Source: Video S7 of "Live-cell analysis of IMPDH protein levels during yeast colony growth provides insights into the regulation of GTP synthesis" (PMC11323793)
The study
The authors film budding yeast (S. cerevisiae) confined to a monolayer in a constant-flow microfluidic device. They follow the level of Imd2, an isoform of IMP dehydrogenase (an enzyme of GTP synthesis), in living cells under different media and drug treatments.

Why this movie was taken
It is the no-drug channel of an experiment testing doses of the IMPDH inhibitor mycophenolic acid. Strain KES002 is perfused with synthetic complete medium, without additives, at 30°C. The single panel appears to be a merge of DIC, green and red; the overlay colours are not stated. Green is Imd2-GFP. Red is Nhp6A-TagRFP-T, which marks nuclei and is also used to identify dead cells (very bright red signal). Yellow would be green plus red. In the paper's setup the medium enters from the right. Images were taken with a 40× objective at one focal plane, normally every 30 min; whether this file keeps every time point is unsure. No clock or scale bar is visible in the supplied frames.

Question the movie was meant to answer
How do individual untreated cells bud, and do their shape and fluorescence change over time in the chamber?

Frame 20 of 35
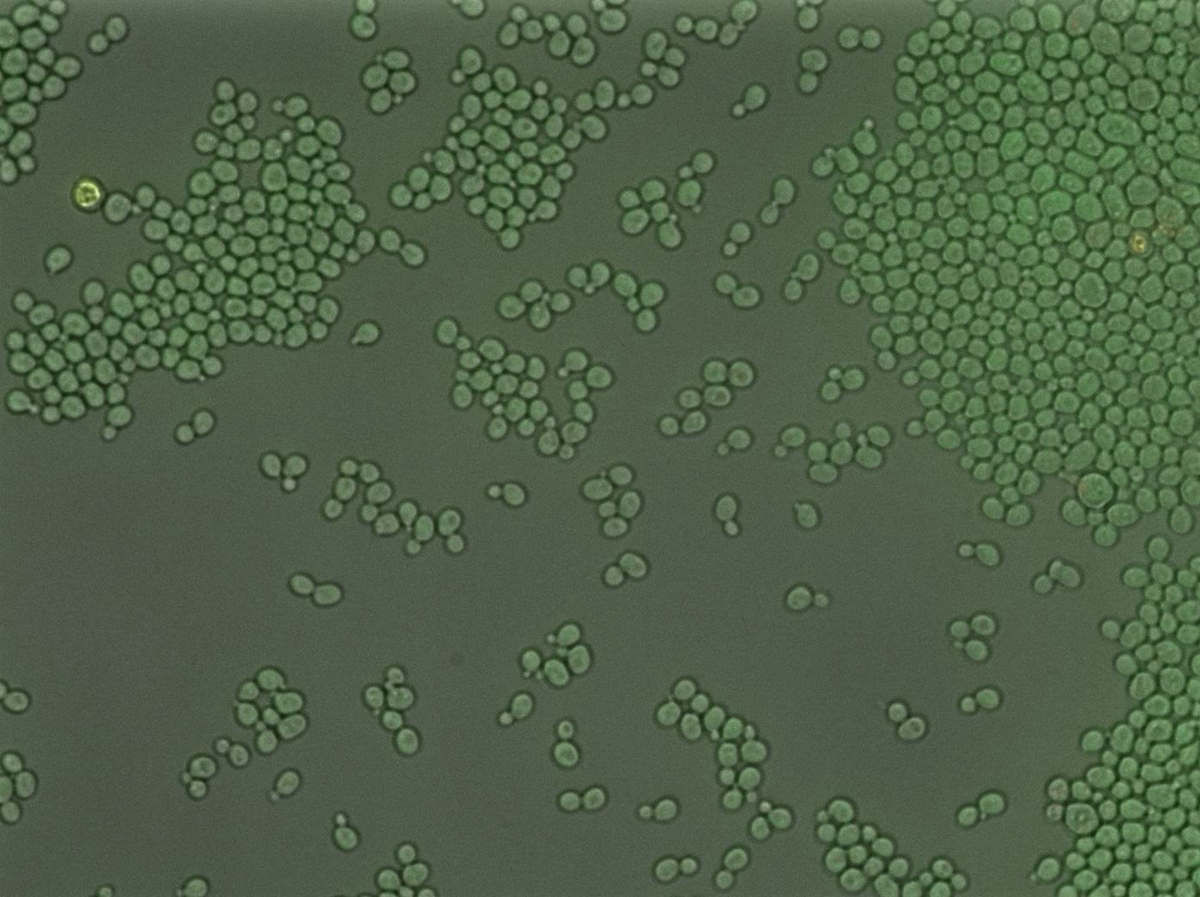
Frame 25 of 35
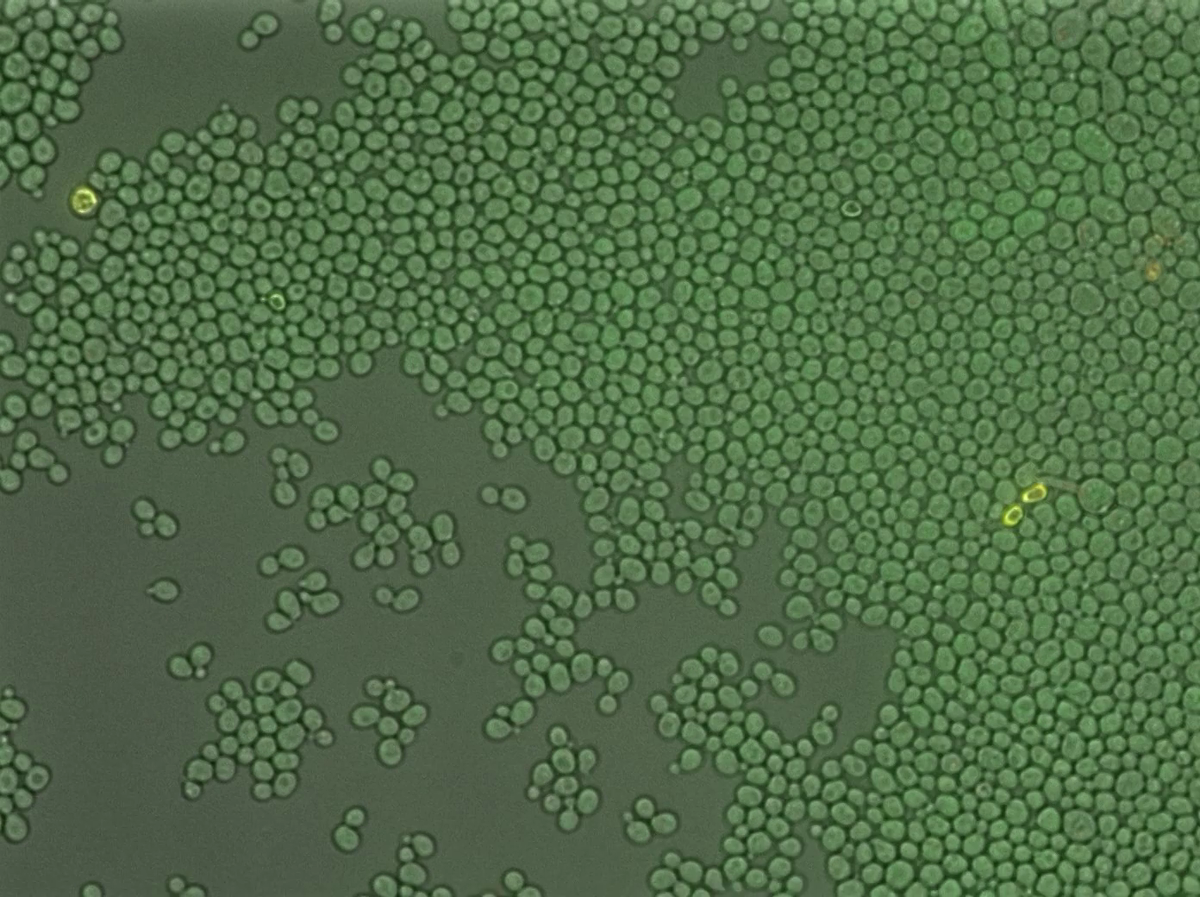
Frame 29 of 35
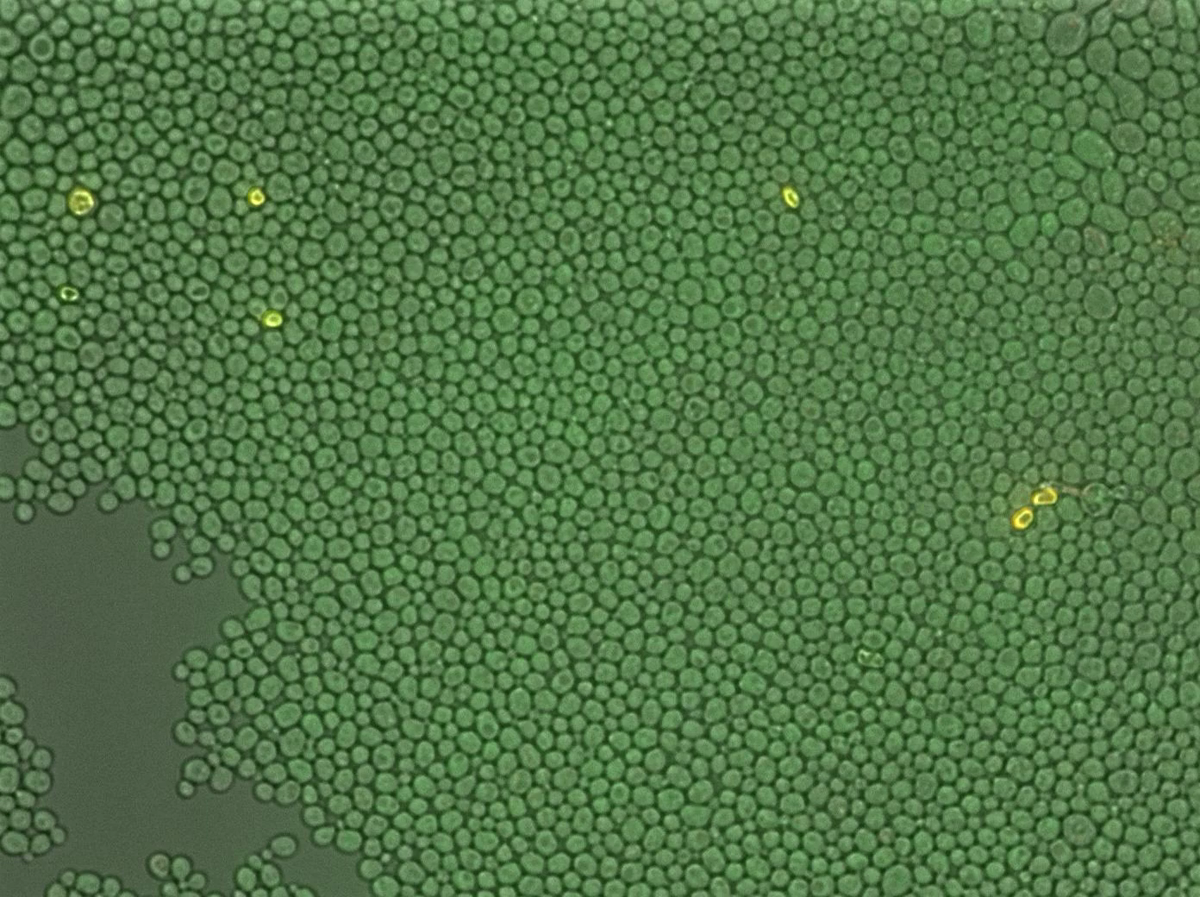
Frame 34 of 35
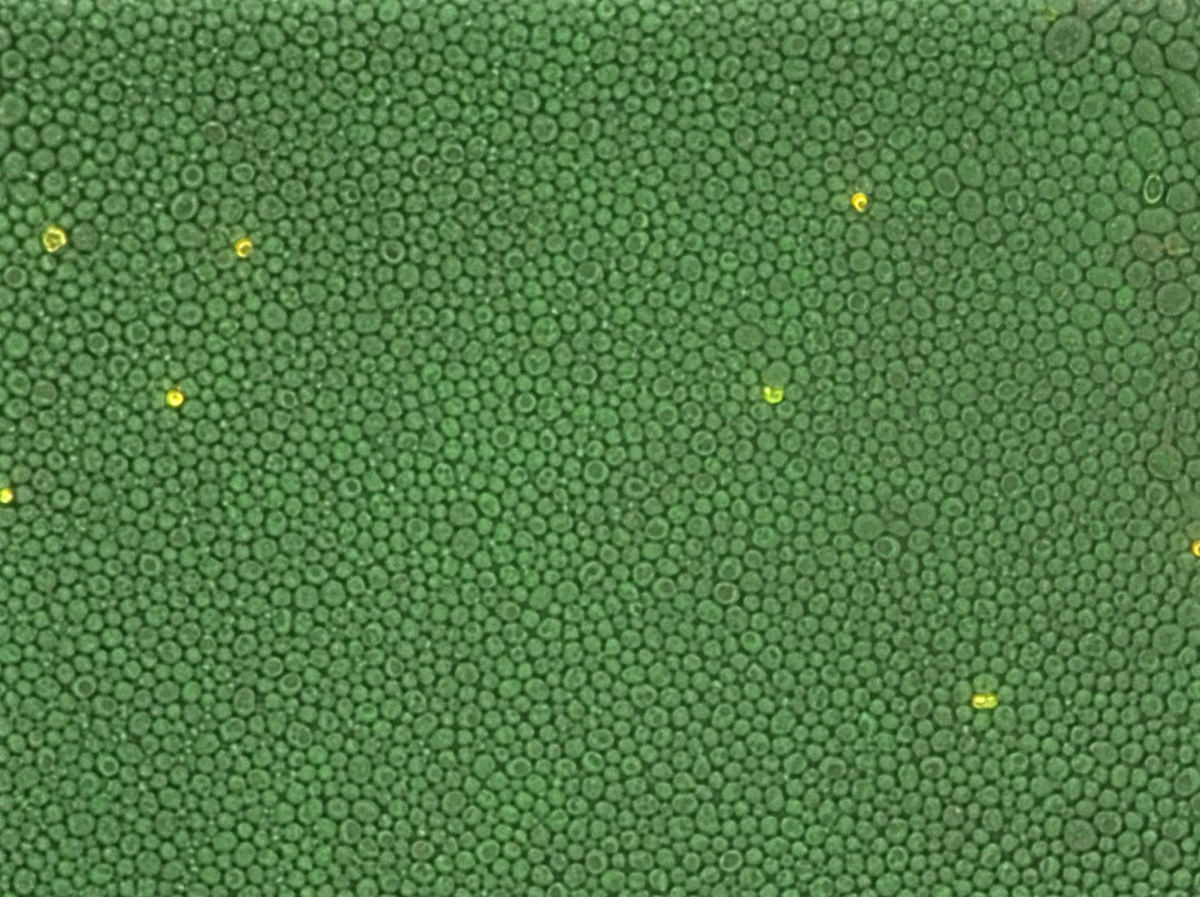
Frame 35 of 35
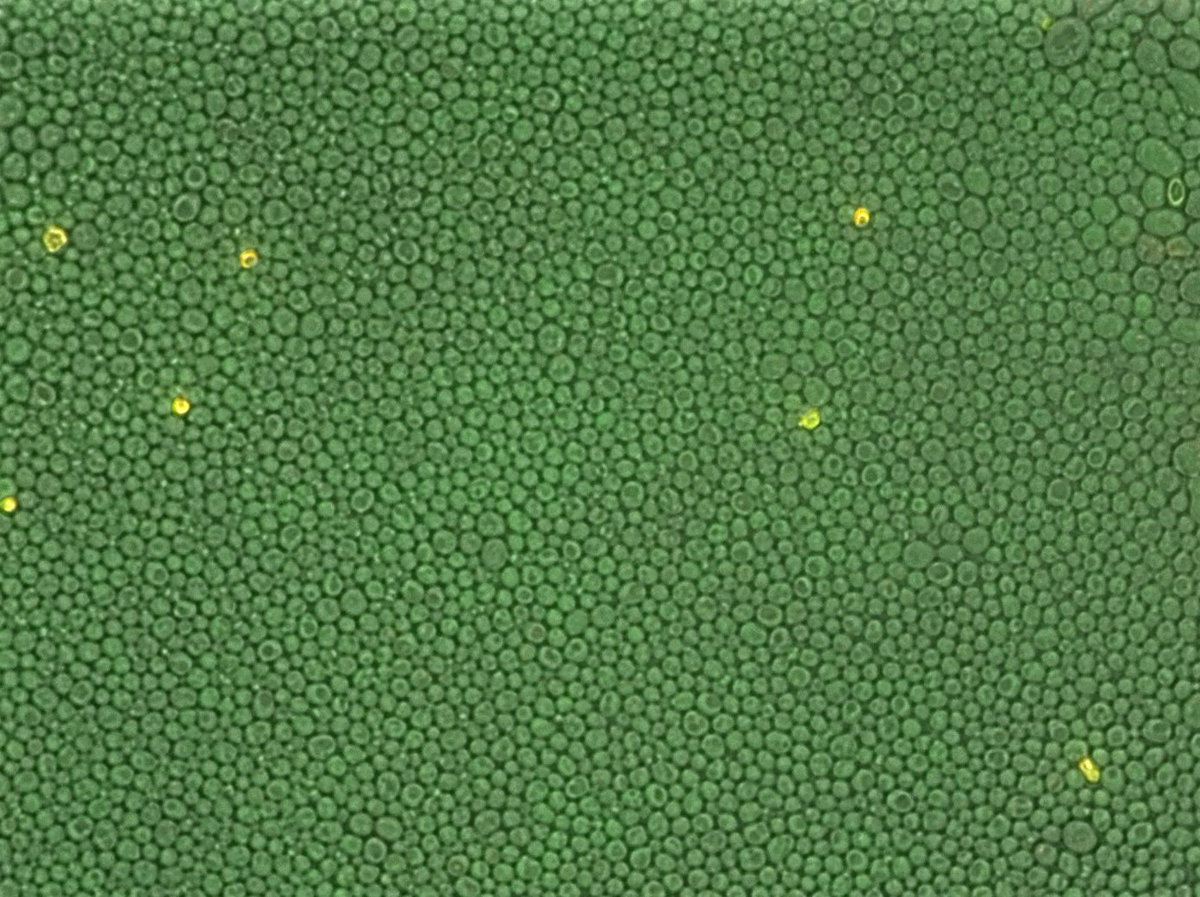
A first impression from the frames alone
The sheet reverses and moves against the medium flow once the last open pocket seals. Frames: until about frame 30 cells near the front advance downstream. After the pocket seals near frame 31, dead cells on the upstream side travel toward the inlet, some by several cell widths per frame, while those downstream barely move. Inference: the layer behaves like a growing, nearly incompressible material. Division adds up across it, and the stationary point shifts when the downstream outlet jams. The background does not predict motion against the perfusion, and it means lineage and nutrient histories near the inlet change late in the run.

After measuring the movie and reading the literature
Crowded yeast sheet grows back toward its food
Once a one-cell-thick layer of growing yeast fills the view, much of it is pushed back toward the incoming medium, a behaviour the authors had already reported and, for drug-treated cells, plotted.

What could not be tested comes first. The downstream exit lies outside every movie, there is no flow log, and division rate was not measured, so the claim that the exit jams stays an inference.

The motion itself is real. Budding yeast in this chamber grow as a single layer, with medium entering from the right. Until frame 30 the middle of the layer moves downstream at roughly 10-20 px per frame while the inlet edge hardly moves. In the right part 0.03 of 38 displacement vectors point toward the inlet at 28->29 and 0.96 of 27 at 31->32. The left half follows: 30 of 32 downstream at 31->32, 55 of 63 inlet-ward at 34->35. Mismatched frames leave 2 of 264 vectors. Dead cells agree, and a large cell at top right stays put as its neighbours pass. The layer does not flip as a whole: a line of no motion enters from the inlet side and sweeps left in about 1.5 h. The exact onset step is uncertain, since the coarser map gives 3 against 3 at 30->31.

Other movies narrow the claim. Inlet-ward motion on the inlet side appears after confluence in 5 of 5, though only at times in S2 and S5. The left half ends inlet-ward in 2 of 5 (S1, S3), is mixed in S6, and stays downstream in S2 and S5. Only S1 repeats a reversal of the left half, and slowly. S3 shows no downstream phase. The quick turn at sealing repeats in 0 of 5, and in S6 inlet-ward motion starts before the field fills.

The best account is ordinary: growing cells in a packed sheet push out at both ends. The graded motion is seen; why the no-motion line moves is not. The authors favour faster growth near the nutrients; a change in exit resistance or a yield event remain open. Fitted divergence before and after sealing did not decide between them.

The paper already reports this. The text describes marker cells pushed both ways and net movement toward the nutrient source, Fig 5 tracks them, Fig S7 plots the shifting zero crossing, and Fig 2A shows cells pushed into the inlet. Fig 3 and Fig S5, from this same experiment, show confluence and dead cells but no motion. Yeast in dead-end chambers also advance toward nutrients. What is left is the speed of the turn in one untreated field.

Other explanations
1. Stage shift or focus change: under 2%. Still and moving cells share a frame and the field is graded.
2. Flow interruption or surge: about 5%. No flow log is available; perfusion is stated as constant 0.5 psi. Sudden events do occur: S5 has a 'blowout' (Fig S3). S7 shows no gap or tear, and its gradient is sustained for 4 steps.
3. Nutrient gradient making growth faster near the inlet (authors' reading): about 40% as main cause of the shift. Fits the slow drift in S1 and S6; fits the 1.5 h turn in S7 less well. Not tested here.
4. Sudden yielding of a jammed mass near the inlet: about 15%. Inlet band is nearly still at 27->30 (0, 0, -0.5 px), then +14.5 and +21; rests on 10-19 vectors at the onset step, one movie, and the coarser map gives 3 against 3 there.

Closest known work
Nearest: PMC11323793 (source, opened). Same strain and device, same two-way expansion, net motion to the nutrient source and leftward shift of the zero-motion line. Differs: its plots are of MPA-treated cells; outlet sealing is not discussed in the passages read.
PMC6624017 (passages opened): yeast monolayers in dead-end chambers advance toward the nutrient source as cells push each other, local velocity falling deeper in; the far end is closed from the start, so there is no reversal.
PMC6220194 (passages opened): yeast under pads grow out and are carried off by flow; no reversal in passages read.
PMC11809470 (not opened; search listing): growth-induced pressure in confined yeast.
Left as new: only that the turn in one untreated field took about 1.5 h and coincided with the last gap closing.

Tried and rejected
Stage drift: rejected. Skipped frames: 35 frames against 103 elsewhere, but area doubling is 4.3 frames here against 4.7 and 3.7 in untreated S1 and S5 and the legend gives 30 min per frame, so this is a shorter file at the same interval. Area growth before against after sealing: divergence -0.004, 0.005, 0.025, 0.034, then 0.099, 0.067, 0.081, 0.083 per frame; inconclusive. Sealing as a general trigger: not supported. S6 has 9 of 35 (9 inlet-ward, 20 downstream) and 15 of 35 vectors already inlet-ward at 3 and 1 frames before confluence, with far-right medians +7.5 and +13.5; S1 shows +2 to +13 on 3-5 vectors; S5 only +2 px, too small to count. My first draft listed S1, S5 and S6 equally and is narrowed here. Tests that cannot be run: outlet state, flow log, division rate.

